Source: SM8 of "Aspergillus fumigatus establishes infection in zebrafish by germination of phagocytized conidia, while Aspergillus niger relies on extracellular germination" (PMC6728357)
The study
The authors inject conidia (spores) of Aspergillus fumigatus or A. niger into the hindbrain ventricle of zebrafish embryos about 28-30 h after fertilization, and compare how the fungi and the host's innate immune cells behave. They also test mutants unable to make galactofuranose, a sugar of the fungal cell wall.

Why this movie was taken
It follows macrophages after injection of the A. fumigatus galactofuranose-deficient mutant ∆glfA, for comparison with the parental strain. The usual dose is 150 conidia. Live confocal time-lapse of an anaesthetised, agarose-embedded embryo; a single panel with fluorescence over brightfield. Green: macrophages (probably the mpeg1:EGFP line; not stated for this movie). Red: the fungus, carrying a red fluorescent protein. Yellow or orange is where the two colours overlap in the image. The printed clock is hours:minutes after infection, 04:00 to 10:03, about 3 min per frame. No scale bar.

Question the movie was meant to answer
How do macrophages behave towards the injected mutant conidia over these hours, and does the appearance or position of the fungus change?

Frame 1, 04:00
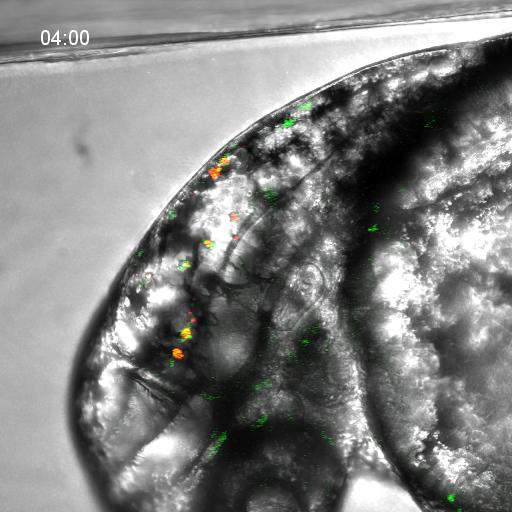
The embryo is meeting the fungus with innate immunity alone, since adaptive immunity has not yet developed at this age. In zebrafish, macrophages migrate through tissue toward injected conidia, engulf them into phagosomes, and may kill them, hold them dormant or carry them elsewhere; spores that escape this control can swell and send out hyphae. Neutrophils may also take part but are unlabelled here. Galactofuranose belongs to the fungal wall that host cells touch and that supports growth, so its loss in ∆glfA could alter uptake, survival or germination. This movie can test how the mutant is handled, but only the parental strain can show what the missing sugar changes.

At 4 h, macrophages have already reached much of the inoculum. Along the dorsal head and deeper in the brain, fungal signal sits in compact clusters, several overlapping macrophage signal, so these conidia are probably engulfed, though overlap could also mean cells lying above or below them. A few small fungal spots lack clear macrophage signal and may be free or inside dim cells. Other macrophages remain dispersed, around the eye and near the yolk, so recruitment is partial. No filaments are visible, consistent with ungerminated spores.

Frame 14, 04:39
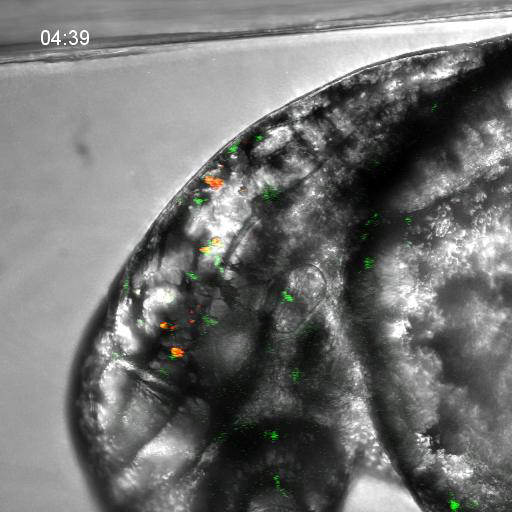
The macrophages are now active, and some of the fungus is moving with them. Conidia cannot crawl, yet a fungal spot deep to the dorsal cluster stayed put for about 20 minutes, then shifted within about 12 minutes (04:18-04:30) to lie beside a neighbouring cluster, where macrophage and fungal signals now meet. The upper of the two deepest clusters also moved away from its partner and loosened. The otic vesicle kept its position, so whole-embryo drift is unlikely; probably macrophages carry these spores as phagosome cargo, although fluid flow or tissue movement could also shift free ones.

The lowest cluster barely moved, so its host cells may be settled. Unladen macrophages patrol: one crossed the brain to the edge of the otic vesicle by about 04:18, stretched and rounded there, then turned back and by 04:36 lay stretched just deep to the middle cluster. A dimmer one over the vesicle stayed local. Such excursions look like searching, and the return to the middle cluster may be recruitment, though individual paths are uncertain. Overlap weakened in places, but this need not mean spore release. Fungal signal persists without filaments, giving no sign of hyphal growth or clearance.

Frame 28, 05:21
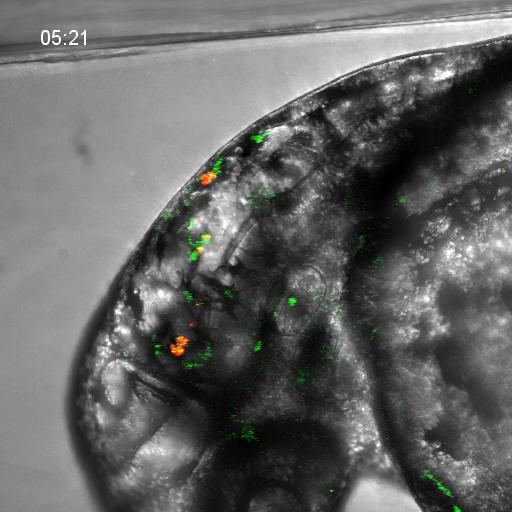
The macrophages are probably gathering fungal cargo into fewer, tighter groups. The upper of the two deepest clusters, which had earlier moved away, rejoined the lower one within about six minutes, and the pair then stayed together for over half an hour, shifting shape. A fast approach followed by lasting contact fits a laden macrophage meeting another, or one cell taking the other's spores; without visible cell borders, these cannot be separated. The lowest group stayed near its place, which supports settled host cells there.

Small loads also travel. Between 05:03 and 05:12 a macrophage overlapping a small fungal spot moved down from between the groups to the edge of the deepest pair, and by 05:15 it was no longer separate, so it probably joined. From 05:15 a second spot was moving down the same gap, also with macrophage signal on or beside it. Two tiny spots there that hardly moved may be free or in dim cells.

The middle cluster shifted slightly toward the head surface as macrophage signal built up around it, and late in the interval a macrophage lay against the dorsal cluster, both consistent with continuing recruitment. The macrophage near the otic vesicle remained local. Fungal signal persists without filaments, so the mutant shows neither germination nor clear elimination yet.

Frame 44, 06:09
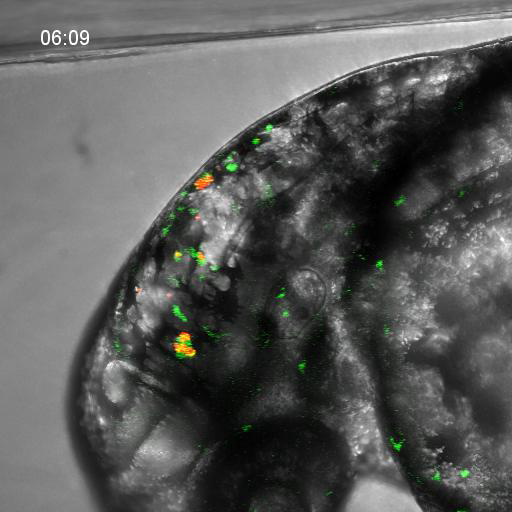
Macrophages are probably both pooling and redistributing fungal cargo. The spot that was travelling between the groups came down to just above the deepest pair by 05:30, with macrophage signal over about half to three quarters of it, and three minutes later it had merged. Fungal area in the deep group rose by about a sixth and stayed higher, so the load was probably added by a macrophage rather than lost from the focal plane. The cluster then held its place as macrophage signal built up on and beside it, consistent with more host cells engaging it.

The middle group did the reverse: its two parts drew together by 05:45, then by 05:54 one lay nearer the head surface, still overlapping macrophage signal, while the other stayed. Gathering is therefore not one-way, as my last note implied; cargo can also be separated, perhaps as two host cells part.

Macrophages came and went around the dorsal cluster, which hardly moved, and a few small fungal spots elsewhere also stayed put. Fungal signal persists without filaments, so the mutant still looks contained but not clearly eliminated.

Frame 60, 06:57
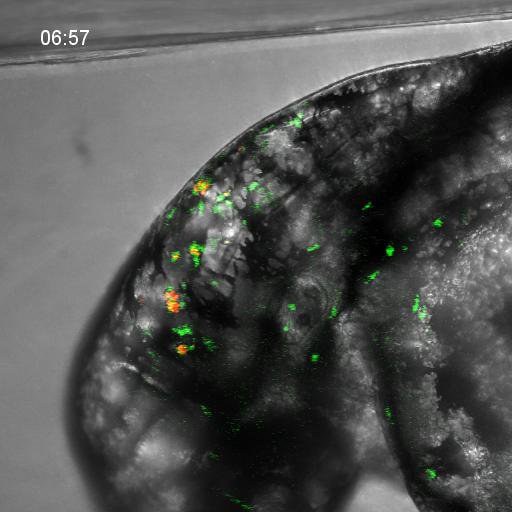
The deepest host-cell group has split, and most of its fungal cargo has moved away. It stayed compact until about 06:24, stretched by 06:33 and had parted by 06:42. The larger part then travelled about two-thirds of an otic vesicle length toward the middle group, reaching a small fungal spot where a macrophage had lingered, while the smaller part stayed. Conidia cannot crawl, and a remnant left in place argues against drift, so one or more phagocytes probably pulled away carrying spores. Macrophage signal overlaps much of the moving part, but weakly, and is thin at its edge, so its carrier could be a dim macrophage or an unlabelled neutrophil.

At the dorsal cluster, macrophage signal gathered around and over the fungus from about 06:39 and overlapped nearly all of it at 06:51, consistent with recruitment and closer engagement. The fungus there became somewhat dimmer, but its area only fluctuated, so killing is not evident. The middle pair barely moved. Without filaments, the mutant still looks ungerminated; its distribution is changing more clearly than its form.

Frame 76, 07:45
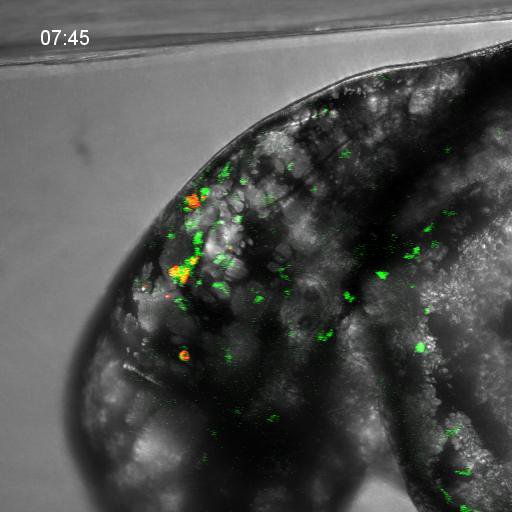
Macrophages are probably pooling fungal cargo again, this time at the middle group. The travelling mass paused until about 07:06, closed most of its gap by 07:21, had merged with the nearer middle spot by 07:30 and touched the second by 07:45. A continuous band of macrophage signal now links the parts and overlaps much of the fungus. This signal strengthened only as the mass arrived, at 07:24-07:30, so it may report receiving macrophages as much as the carrier, which remains unidentified. In other zebrafish infections neutrophils can hand A. fumigatus conidia to macrophages (PMC6746390), but neutrophils are not visible here. Cell fusion cannot be told from close contact.

Along the dorsal surface, a macrophage overlapping a small fungal spot apparently moved step by step to the edge of the dorsal cluster between 07:30 and 07:45, so that site too may be receiving cargo. The deep remnant stayed behind, round and at times ring-like with a dark centre, probably held by a settled phagocyte whose spores lie around its nucleus or a vacuole. A tiny fungal spot near the vacated path lacks clear macrophage signal and may be free or in a dim cell. The mutant still forms no visible filaments, and fungal signal persists.

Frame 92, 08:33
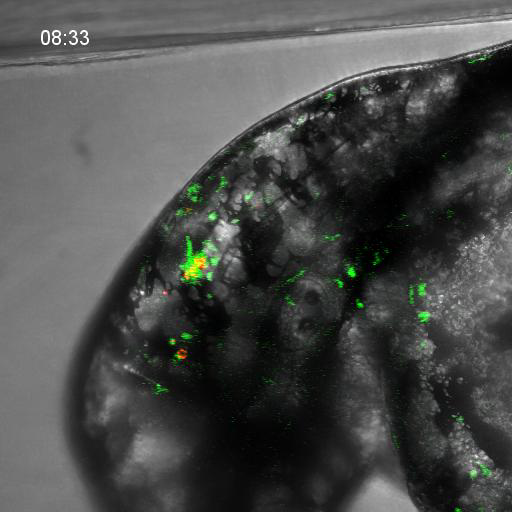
Macrophages are enclosing the merged middle fungal group more completely. Its parts had compacted by 07:54, and by 07:57 macrophage signal overlapped nearly all of the fungus and ringed most of it, an arrangement then kept. A slender macrophage process reached from it toward the dorsal site at 08:03, and another does so at 08:33, so such extensions come and go. This fits several phagocytes packed around shared cargo, one extending or arriving, though cell borders remain unresolved. The processes carry no fungal signal, so they are not hyphae.

The dorsal site is losing visible fungus. From 07:48 a macrophage with a small fungal load separated from it and apparently moved along beneath the head surface, level with the middle group by 08:06, before it was lost; no merger was seen. The remaining fungus mingled with macrophage signal at 08:09, nearly vanished by 08:15, returned dim and diffuse at 08:18-08:21 and is now almost gone, while macrophages remain nearby. Loss within six minutes and a blurred return point to movement out of the plane more than to killing.

The deep remnant stayed in place as a ring, with macrophage signal and a small fungal spot now beside it. Still no filaments.

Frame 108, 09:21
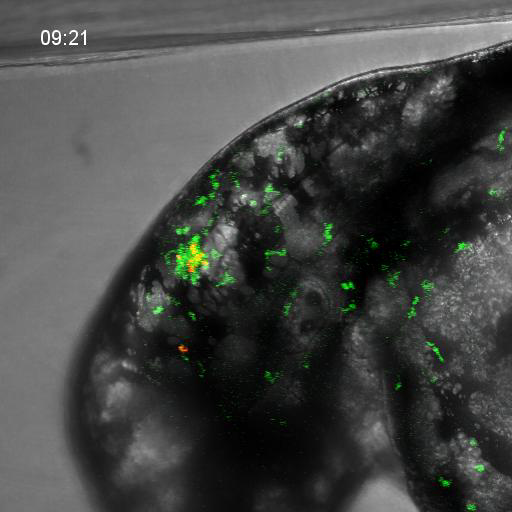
Macrophages are building a larger, more mixed aggregate around the middle fungal group. The slender process had withdrawn by 08:36, but at 08:45 another thin strand joined the mass to a macrophage near the dorsal site and was gone three minutes later, so contacts there are brief. Macrophage signal around the fungus broadened into a rounded mass, clearly from about 09:03. Fungus stayed on one side until about 09:00, then lay in several patches through the mass, and its area here rose by about a third. This fits more phagocytes joining and spores being shared or rearranged, a granuloma-like arrangement; spreading, a focal shift or spore swelling could also enlarge the signal. In other zebrafish larvae macrophages form tight clusters around A. fumigatus (PMC6091969). A small fungal spot between the dorsal site and this group, seen from 08:36 to 08:45, was then lost without visibly reaching it; the dorsal site still shows no clear fungus.

The deep remnant, ring-like until about 08:54, became two spots and then a smaller one by 09:12. Its phagocyte may have compacted or degraded cargo, but a focal shift could do the same. The tiny isolated spot, long without clear macrophage signal, faded by 09:21 after a macrophage had come close; uptake is possible but unseen. Other macrophages still patrol, and the mutant shows no filaments.

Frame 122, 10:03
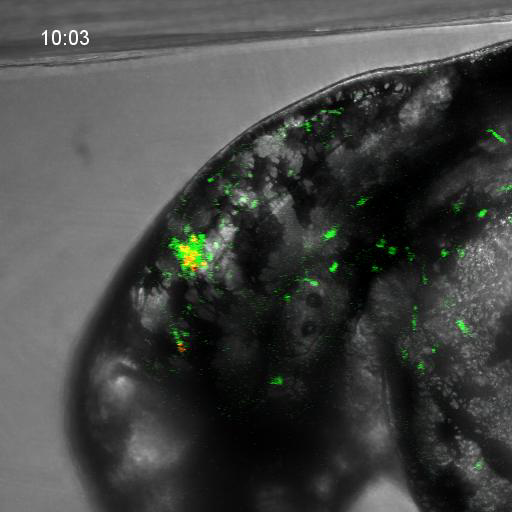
Macrophages are now holding most of the visible fungus in one stable aggregate. The middle mass stayed in place from 09:21 to 10:03 and its overall size hardly changed, while its outline alternated between ragged and smooth. Fungal patches kept shifting inside dense macrophage signal, and fungal area in the mass rose modestly, through rearrangement, focus, unseen arrivals or spore swelling. One patch stood out from its edge from 09:30 to 09:51 and was back against the mass by 09:57, so cargo is probably still being rearranged by motile phagocytes. This strengthens the granuloma-like reading, though cell borders remain unresolved.

The deep remnant persisted, small and in place, with macrophage signal stretching from it toward the aggregate by 10:03. The tiny fungal spot near the vacated path was visible again at 09:24; a macrophage lay against it at 09:27 and had left it behind by 09:30. It was briefly joined by a second spot at 09:48-09:51 and lost again by 10:03. The earlier fading is therefore weak evidence of uptake, and contact need not lead to removal. Other macrophages kept stretching, rounding and patrolling, and the dorsal site showed no clear fungus.

By 10 h, ∆glfA has been redistributed and clustered without visible filaments. Neither complete clearance nor a mutant-specific effect can be inferred without viability data and matched parental embryos.

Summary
Embryonic macrophages act as motile phagocytes that find, probably engulf, and relocate spores that cannot move themselves. At 04:00 fungal signal lay in several compact groups along the dorsal head and deeper brain, many overlapping macrophage signal, while other macrophages patrolled. Between 04:18 and 06:09 some groups shifted, joined or separated. Small loads overlapping macrophage signal twice travelled to the deepest pair (05:03–05:15 and 05:24–05:33), and after the second the fungal area there stayed larger. From 06:33 the deepest group split. Its larger part travelled toward the middle group and merged with it by 07:30–07:45, leaving a remnant behind. Macrophages enclosed this shared cargo by 07:57 and from about 09:03 formed a broader mass with fungal patches inside, which persisted through 10:03. A laden macrophage left the dorsal site from 07:48; the remaining signal there dropped within six minutes, returned blurred and was almost gone by 08:33, so focus or movement explains its loss better than killing. The system thus moved from scattered cargo to one dominant, granuloma-like aggregate, although individual cell borders, and therefore uptake and transfer, were not resolved.

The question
The movie answers this partly. Macrophages associate closely with ∆glfA conidia, probably carry them, and gather around them: compare the separate groups at 04:00 and 05:21, the arriving load at 05:30, the split deep group at 06:57, the enclosed middle group at 08:33 and the aggregate at 10:03. Fungal position clearly changes. Fungal appearance changes from compact groups to patches within macrophage signal, but no filaments appear, so germination into hyphae is not seen. Persistent fluorescence does not prove viability. In the paper's movie of macrophage responses to A. fumigatus (SM3, which does not name the mutant and is presumably parental), macrophages also gather fungus into dense groups without obvious filaments. Several smaller groups remain there near 10 h, and a large mass stands out by about 15–16 h. The behaviour is therefore not peculiar to the mutant, and one embryo of each cannot show whether lost galactofuranose alters its timing.

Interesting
Fungal cargo left the deep group in bulk while a remnant stayed (06:33–07:45). Phagocytes may differ in whether they settle or migrate after loading. Movement is well supported; the carrier is uncertain, because macrophage signal was weak at its edge and strengthened only on arrival. Neutrophils can pass A. fumigatus conidia to macrophages in zebrafish (PMC6746390). Membrane-labelled macrophages, a neutrophil reporter and three-dimensional tracking would identify the carrier.

The deep remnant looked ring- or C-shaped repeatedly from about 06:51 to 08:54. The ring is about a quarter of the otic vesicle's width, far too wide for one conidium, so spores may surround a phagocyte's nucleus or a vacuole. Confidence is low to moderate. High-magnification imaging with nuclear, lysosomal and fungal-wall labels would test this, and a spore-viability reporter would show whether cargo is being degraded.

Many more macrophages were visible behind the otic vesicle and over the yolk at 10:03 than at 04:00, away from visible fungus. This could reflect infection-induced mobilization, normal development, rising reporter expression or focal change, and transmitted light fell by about half, which makes fluorescent cells easier to see. Confidence is low to moderate. Whole-volume counts in uninfected, mock-injected and parental-strain embryos would separate these.

